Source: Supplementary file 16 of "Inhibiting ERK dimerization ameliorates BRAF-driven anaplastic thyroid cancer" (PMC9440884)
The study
The authors treat four human anaplastic thyroid carcinoma cell lines, two BRAF-mutant (8505c, OCUT2) and two RAS-mutant (CAL62, HTH83), with DEL-22379 or the MEK inhibitor U0126, and test signalling, growth, adhesion, invasion and migration.

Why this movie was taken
It is part of a scratch wound assay. A confluent monolayer was kept overnight without serum, given mitomycin C for 2 h to halt proliferation, scratched to leave a cell-free gap, washed, and filmed in 10% serum with vehicle (DMSO), DEL-22379 (1 or 2.5 µM) or U0126 (10 µM). The video has no label; file order suggests OCUT2, perhaps with 2.5 µM DEL-22379, but cell line and especially treatment are unsure. Single panel, greyscale transmitted light, no fluorescent marker. 49 frames; the paper says recording lasted 20–24 h; frame interval and scale are not given.

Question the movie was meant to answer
Do the cells move into the gap under this condition, how, and how far?

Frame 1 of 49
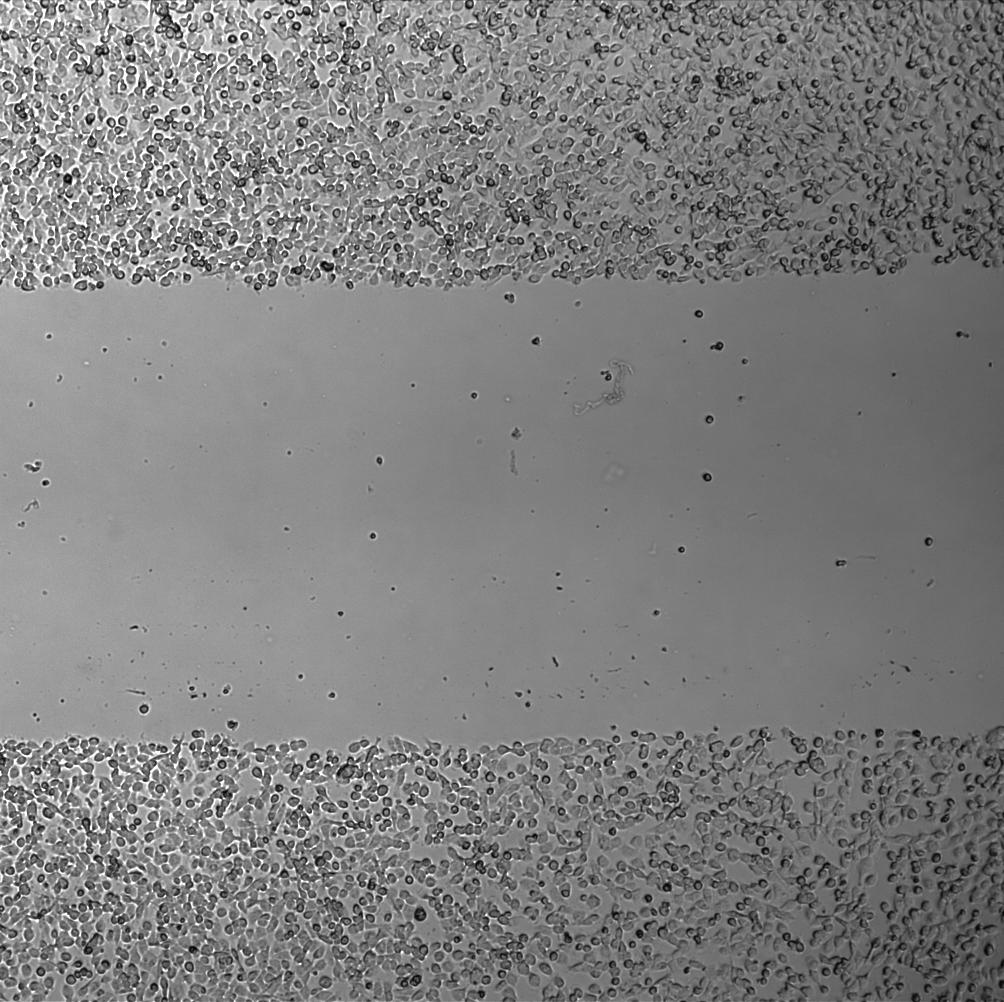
Two banks of anaplastic thyroid carcinoma cells face each other across bare substrate where the scratch removed their neighbours. Carcinoma cells of this type are dedifferentiated and often loosely attached to one another. Losing contact on one side normally lets edge cells polarise: Rac and Arp2/3-driven actin pushes a lamellipodium into the free space, new integrin adhesions grip, and myosin pulls the rear forward. RAS or BRAF mutation keeps ERK signalling high, which in many cells promotes adhesion turnover and motility. The assay asks whether that drive still moves cells when ERK dimerization or MEK may be blocked. Because mitomycin C halts division, closure should come mostly from migration and spreading.

The cells have not yet begun to invade. Both margins are nearly straight, the gap spans a little under half the field, and it holds only scattered round cells or fragments left by the scratch. Many cells are compact and rounded among flatter or spindle-shaped ones, and edge cells show no clear broad protrusions, although thin lamellae could escape this contrast. Rounding probably reflects serum starvation and handling, perhaps drug too. Gaps between cells, especially in the sparser bank, suggest weak cohesion, so individual crawling may prevail over sheet movement.

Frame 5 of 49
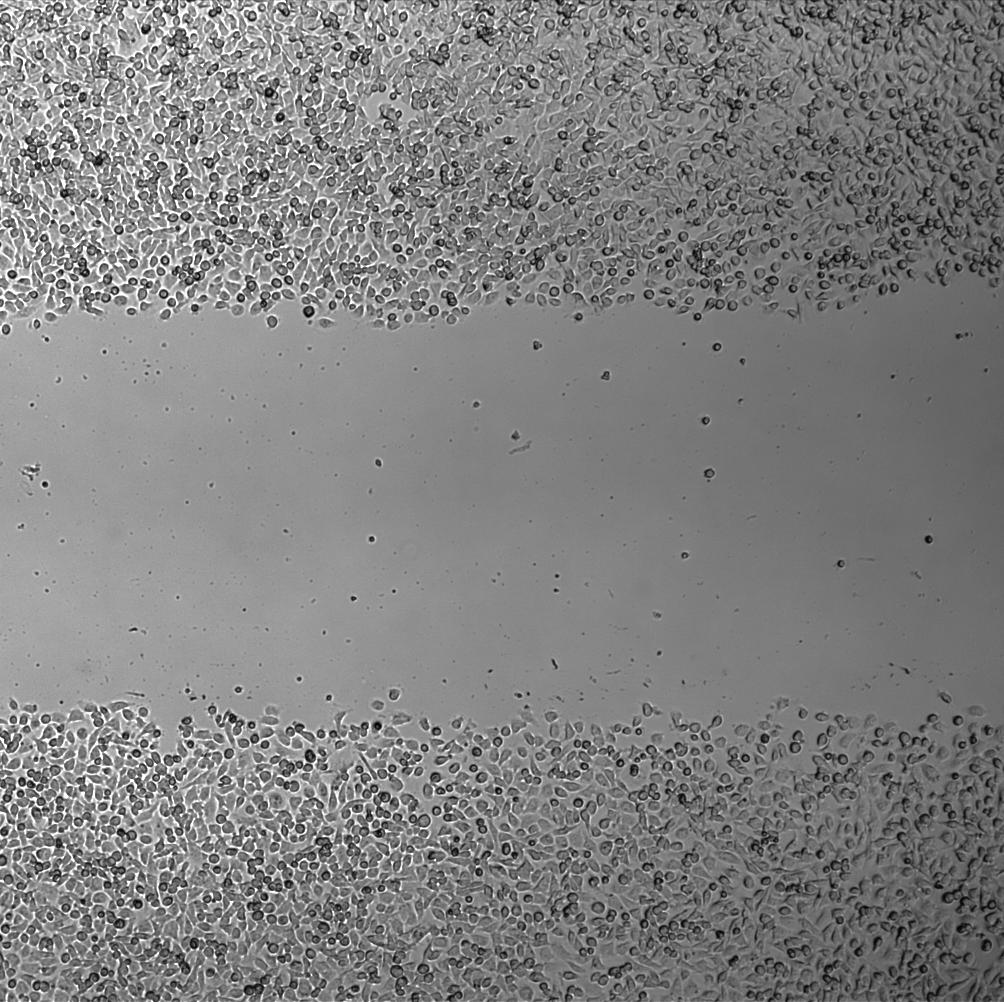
Both edges have begun to invade: cells now crawl into the gap, which has narrowed by roughly an eighth while debris on the bare substrate stays largely in place, so this is cell movement rather than stage drift. If the recording lasted 20–24 h, this took about two hours. Edge cells put out fan-shaped, lamellipodium-like fronts within the first one or two frames. Such a quick start probably uses existing actin and adhesion machinery, triggered by free space and returned serum, before new gene expression contributes much.

The once-straight margins have become ragged, and a few cells sit just ahead of their neighbours, especially at the sparser bank. This supports loosely coupled, individual crawling, though the packed cells behind may also push outward. Some leading cells are compact rather than spread, perhaps between protrusion cycles or only weakly attached. Any inhibitor present has not prevented migration from starting, but without a control its effect on speed cannot be judged.

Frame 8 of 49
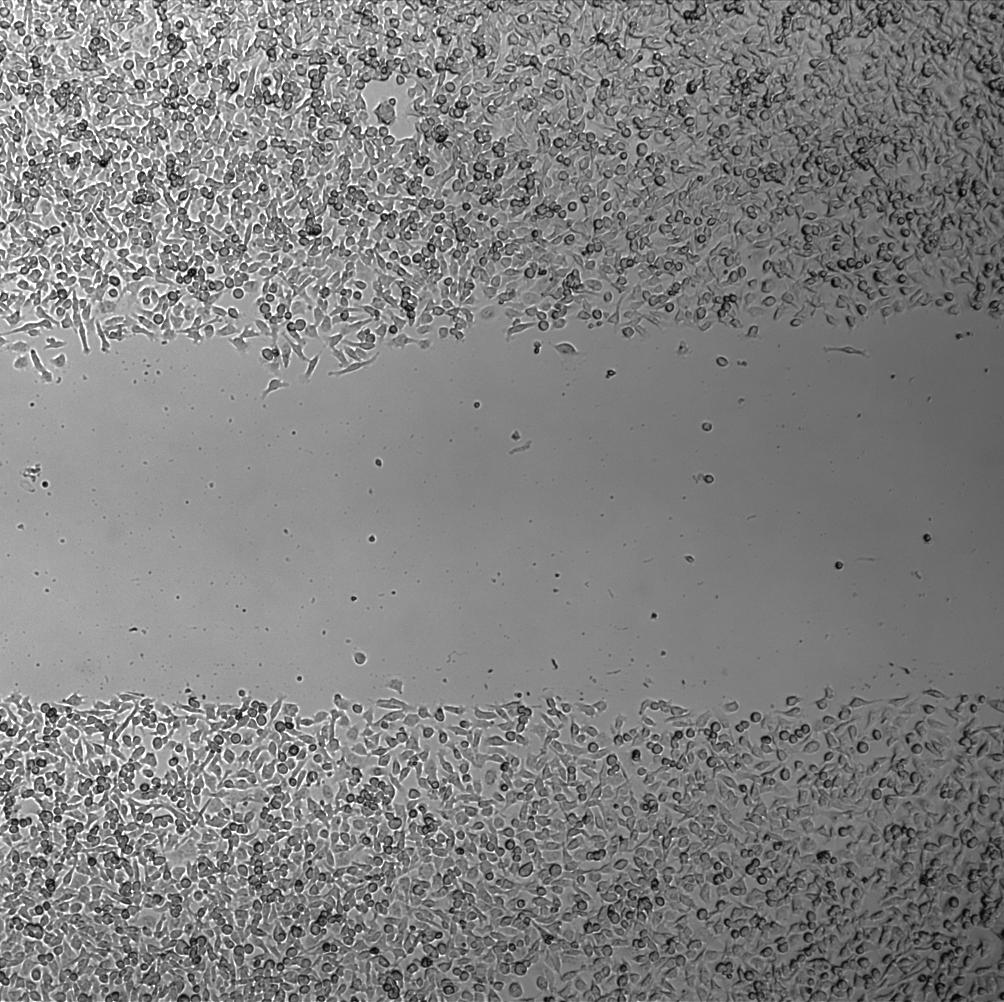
The edge cells are polarising into a mesenchymal crawling shape. Over three frames, most clearly the last, compact cells along part of the denser bank become spindles, many pointing into the gap and a few leaving neighbours behind. Cell elongation of this kind usually means that the front protrudes and grips faster than the rear releases, with Rac-driven actin ahead and RhoA–myosin retraction behind. Returned serum and free space are the probable triggers.

Bare substrate opens between the leaders and the cells behind them, which strengthens the case for weakly coupled crawling over a cohesive sheet pushed from the rear. Some leaders lie obliquely or along the margin, so their direction is only loosely set.

The gap has narrowed by roughly another tenth. The packed margins of both banks gain similar ground, but the foremost cells go much farther at the denser bank, where most new spindles are; cells at the sparser margin also elongate. The earlier impression that the sparser bank has more cells ahead therefore no longer holds. Crowding may promote dispersal, but local adhesion differences could do the same.

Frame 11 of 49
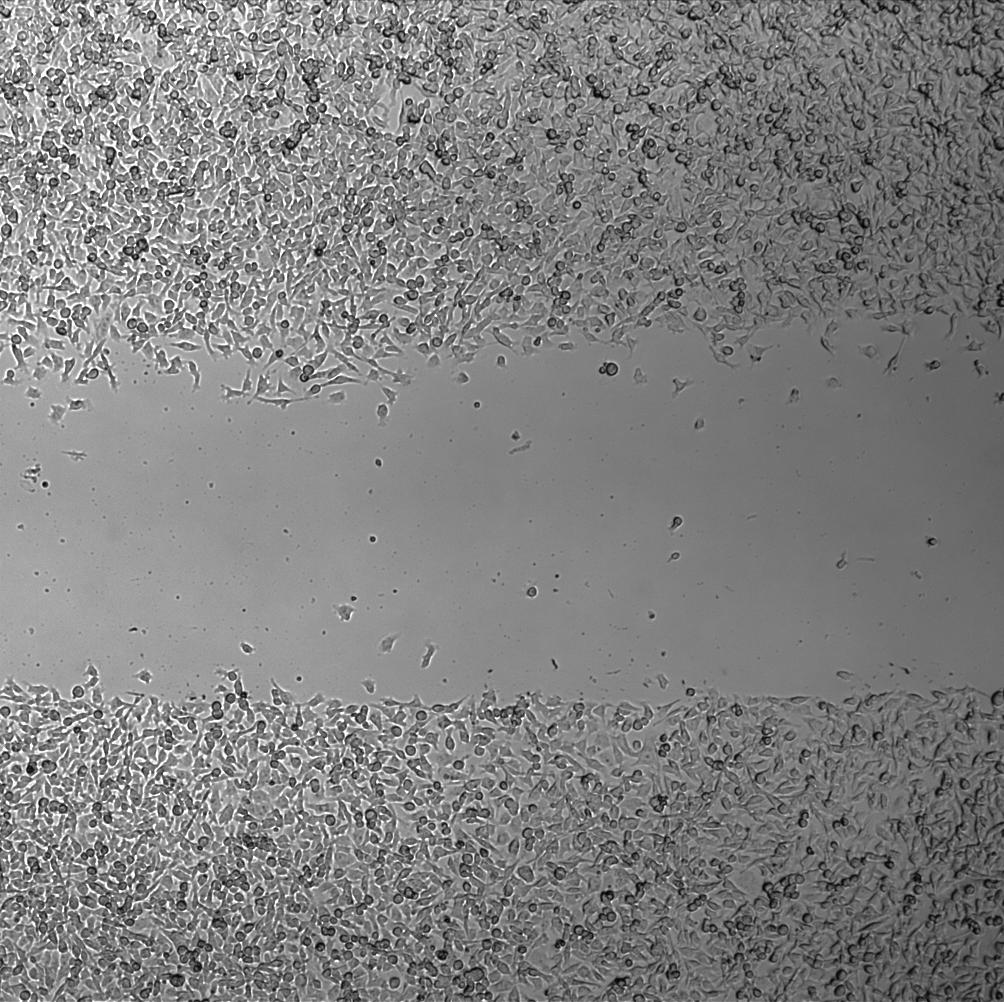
The carcinoma cells are now dispersing as single crawlers from both banks. At the sparser bank a handful of cells move clear of a margin that barely shifts, including one spread cell that advances steadily in every frame and one that travels while compact. The earlier impression of little advance there still fits the margin, but not these scouts. The denser bank keeps gaining ground, and its foremost cells are well separated.

Leader shape is unstable: the spindles become short, many-pointed cells within a frame, then others elongate, some lining up along the margin in apparent contact. The spindle form is therefore a passing phase, probably of competing Rac-driven protrusions alternating with myosin-driven retraction, and the touching cells suggest transient rather than firm cohesion.

A few round bodies in the gap also shift or put out protrusions while debris stays put, so some are living cells, probably scratch survivors reattaching. They could fill space without coming from either edge.

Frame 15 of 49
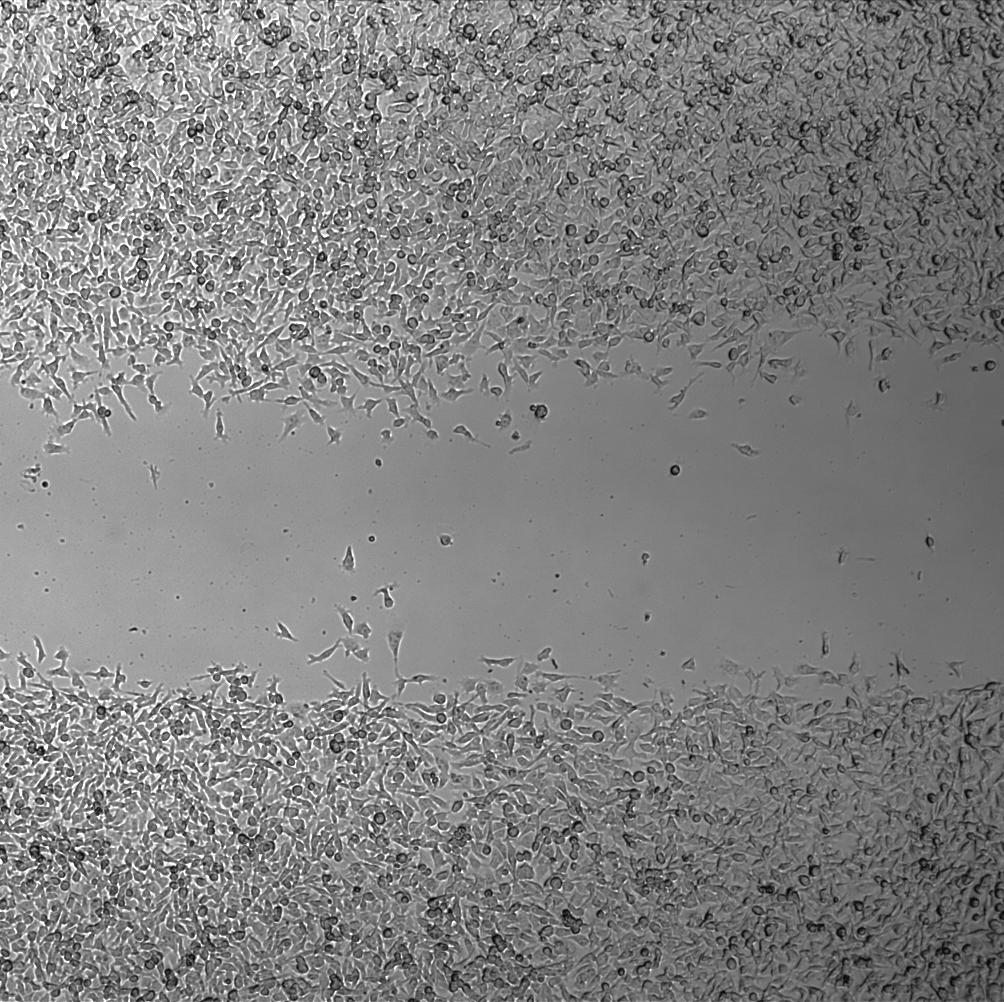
Both banks now advance along most of their length, narrowing the gap by roughly another eighth. The sparser bank is no longer sending only a few scouts: more edge cells elongate and move out, and several gather in a loose cluster around the earlier leaders. One has a long trailing process reaching back to the margin, probably because rear adhesions release more slowly than the front advances. In the denser bank, the chain lying along the edge breaks up and many leaders point into the gap, supporting transient contacts.

Crawling is intermittent. The sparser bank's foremost scout advances for about three frames and then stalls, while a spindle isolated in the gap travels along it, stops and turns. Isolated cells are therefore motile but weakly guided. The inward bias at the margins probably comes from contact inhibition of locomotion, with crowded neighbours suppressing protrusion behind, although a soluble cue is not excluded. Some round cells also shift while debris stays put, so compact shape does not by itself mean death.

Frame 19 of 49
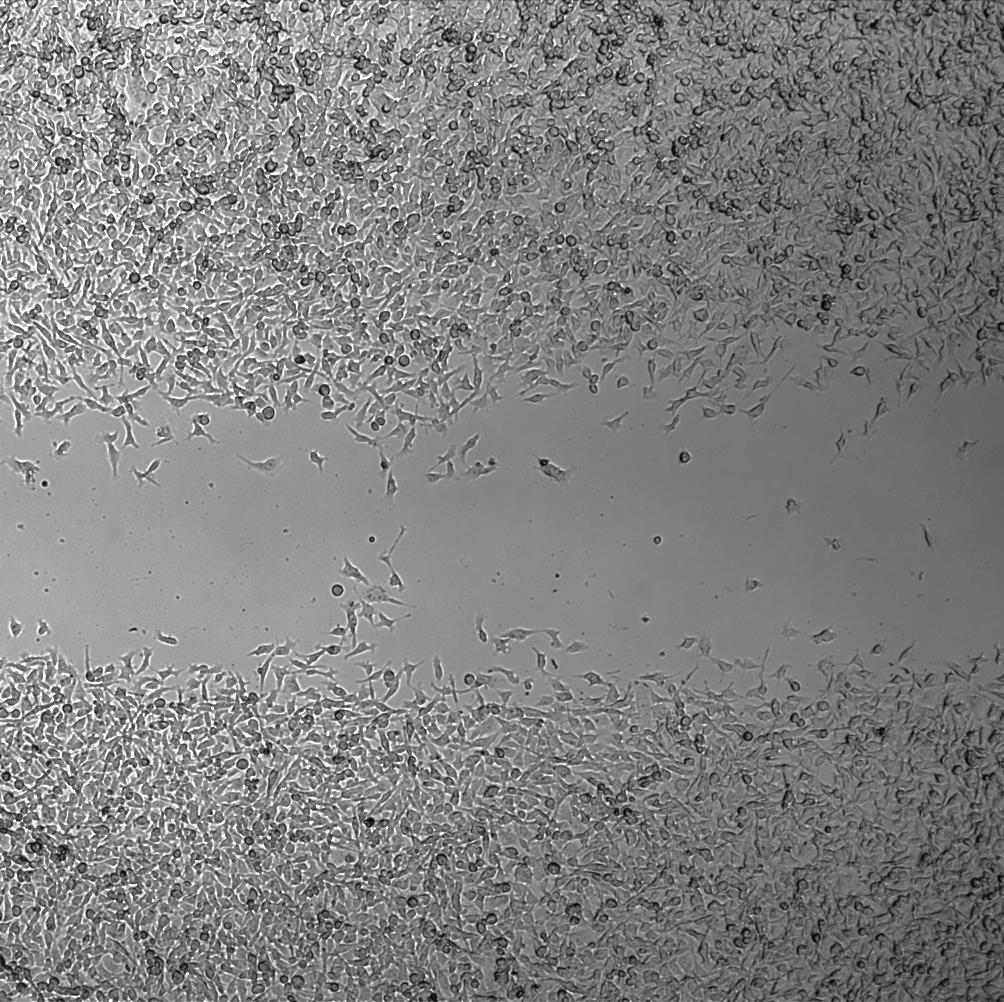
The front is loosening into a deeper zone of motile cells. In the denser bank, polarisation has spread several rows back: followers on one flank are now spindles, many pointing obliquely toward the gap. Departing leaders probably relieve crowding and contact inhibition, letting the next rows protrude; passive pulling is less likely because leaders keep detaching.

The gap narrows by roughly another seventh, and the sparser bank now contributes nearly as much. Its loose cluster has grown into a tongue, where one cell extends a long process almost to a scout from the opposite bank. Followers may be using established leaders as contact guides. Elsewhere, a leader touches a previously isolated spindle, and another cell moves inward with a dark round body, either attached or engulfed.

Near the margin, one round cell gives way to a touching pair, as division would look. Mitomycin C need not stop cells already in G2, but a chance meeting is possible.

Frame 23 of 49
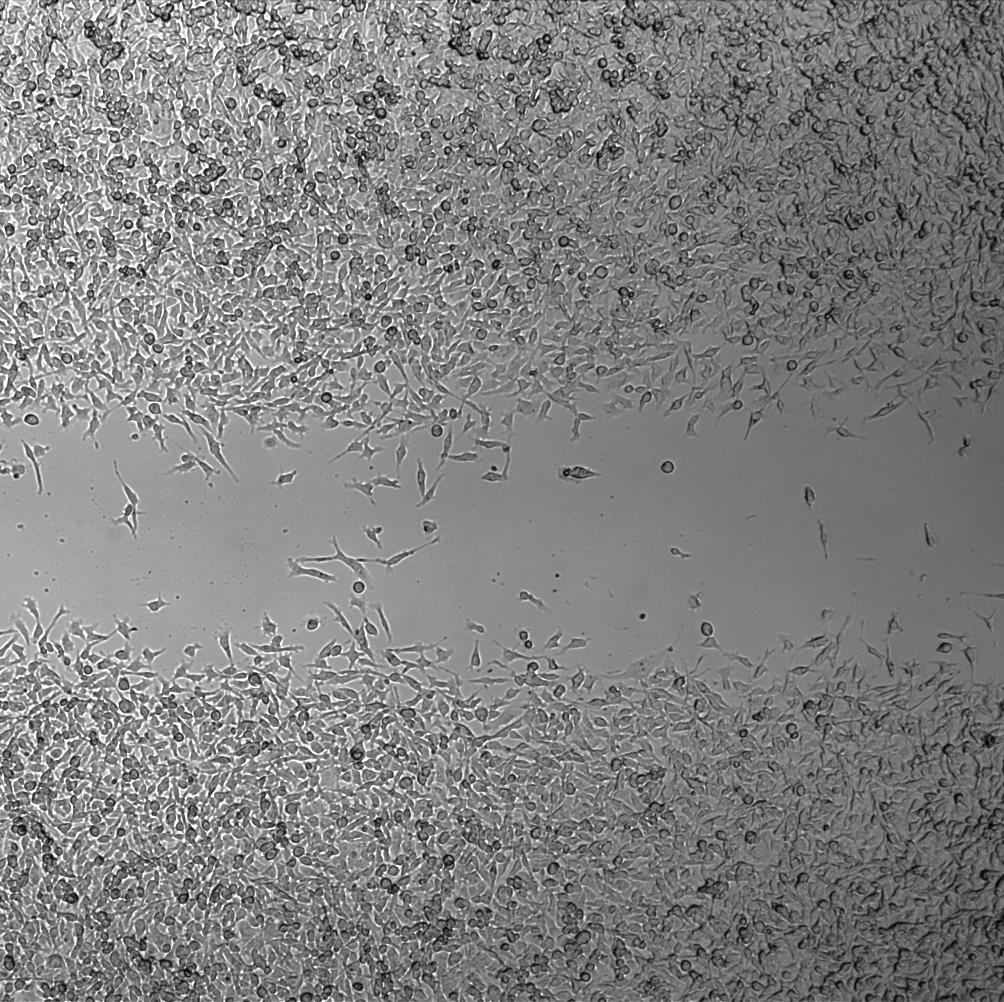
The two fronts first reach one another here, but meeting does not join them. The sparser bank's tongue and the denser bank's scouts come to form a loose, near-continuous column across the gap. Within the last two frames, several cells in its middle stretch sideways along the gap, some process to process, and the column opens up. This fits contact inhibition of locomotion, where touching cells collapse one protrusion and build another elsewhere, though the cells may simply be wandering. The tongue's break-up weakens my suggestion that leaders act as lasting contact guides.

Contacts are not all alike: the leader that reached an isolated cell stays with it, and the pair moves farther into the gap. The cell carrying a dark body keeps it while stretching along the gap and shortening again, so attachment or engulfment remains likely.

Both margins still advance, narrowing the gap by roughly a tenth, with long spindles newly emerging from the denser bank.

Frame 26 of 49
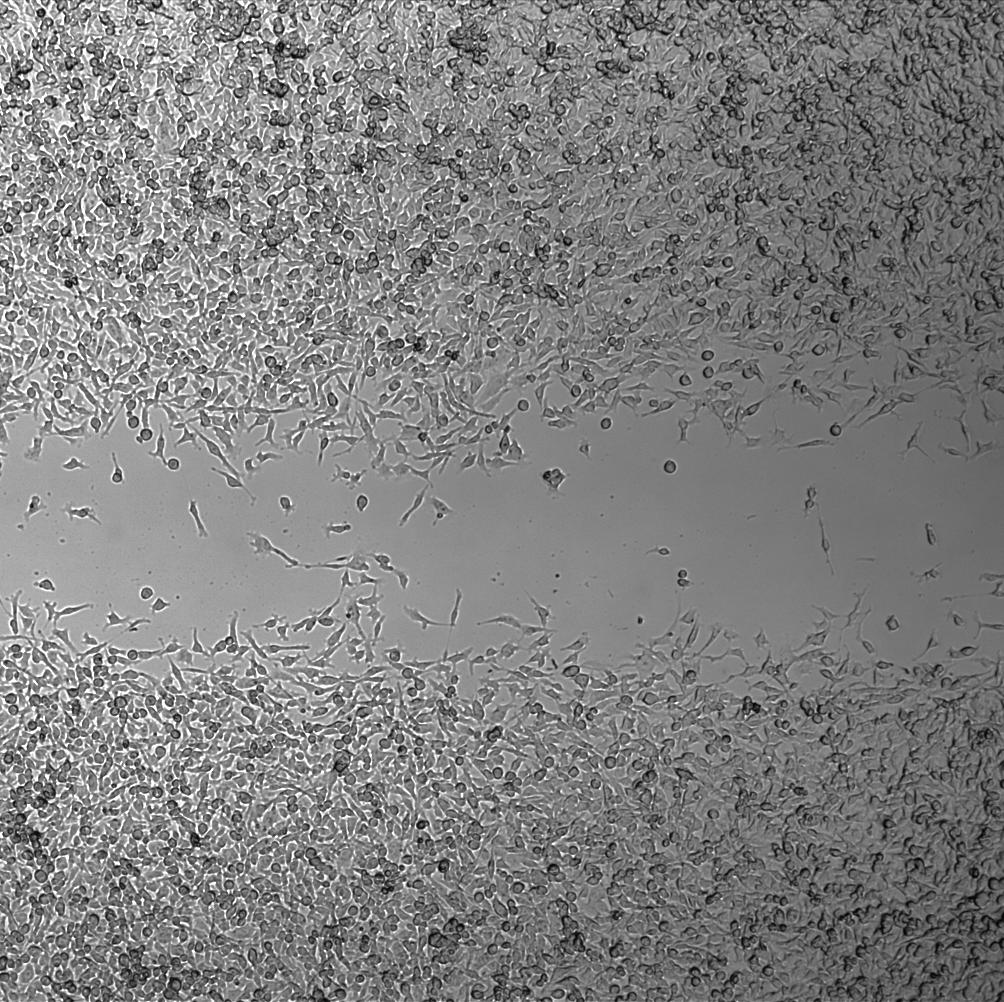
The gap is now filling more by followers catching up with scouts than by scouts going farther. In the denser bank, cells move in among leaders near the middle of the margin and make a compact bulge. Edge cells from the sparser bank fill in beneath the cells stretched along the gap, restoring much of the column that had opened. Those stretched cells keep touching for about three frames, so contact here does not always cause prompt repulsion; adhesion and contact inhibition probably compete. Contacts can still be brief: one touching pair near the denser bank separates within two frames.

Much of the new rounding in the gap is probably mitosis. At least four compact or round cells, one beneath the stretched cells, one by the sparser margin and two toward the emptier end, give way to touching pairs, and most of the pairs begin to spread within a frame. One of these cells was a spindle shortly before. This is about ten hours in, late for cells that were already in G2 at treatment. Some may have been in S phase, because mitomycin C crosslinks need not block S phase as a whole (PMC4278321). Not all rounding ends this way: one cell ahead of the denser bank stays round and still throughout, and a teardrop cell trailing a thin process has probably just lost adhesion.

Overall narrowing is modest, about a tenth, partly because crawling stays poorly directed. The cell carrying the dark body contracts and becomes multi-pointed without losing it.

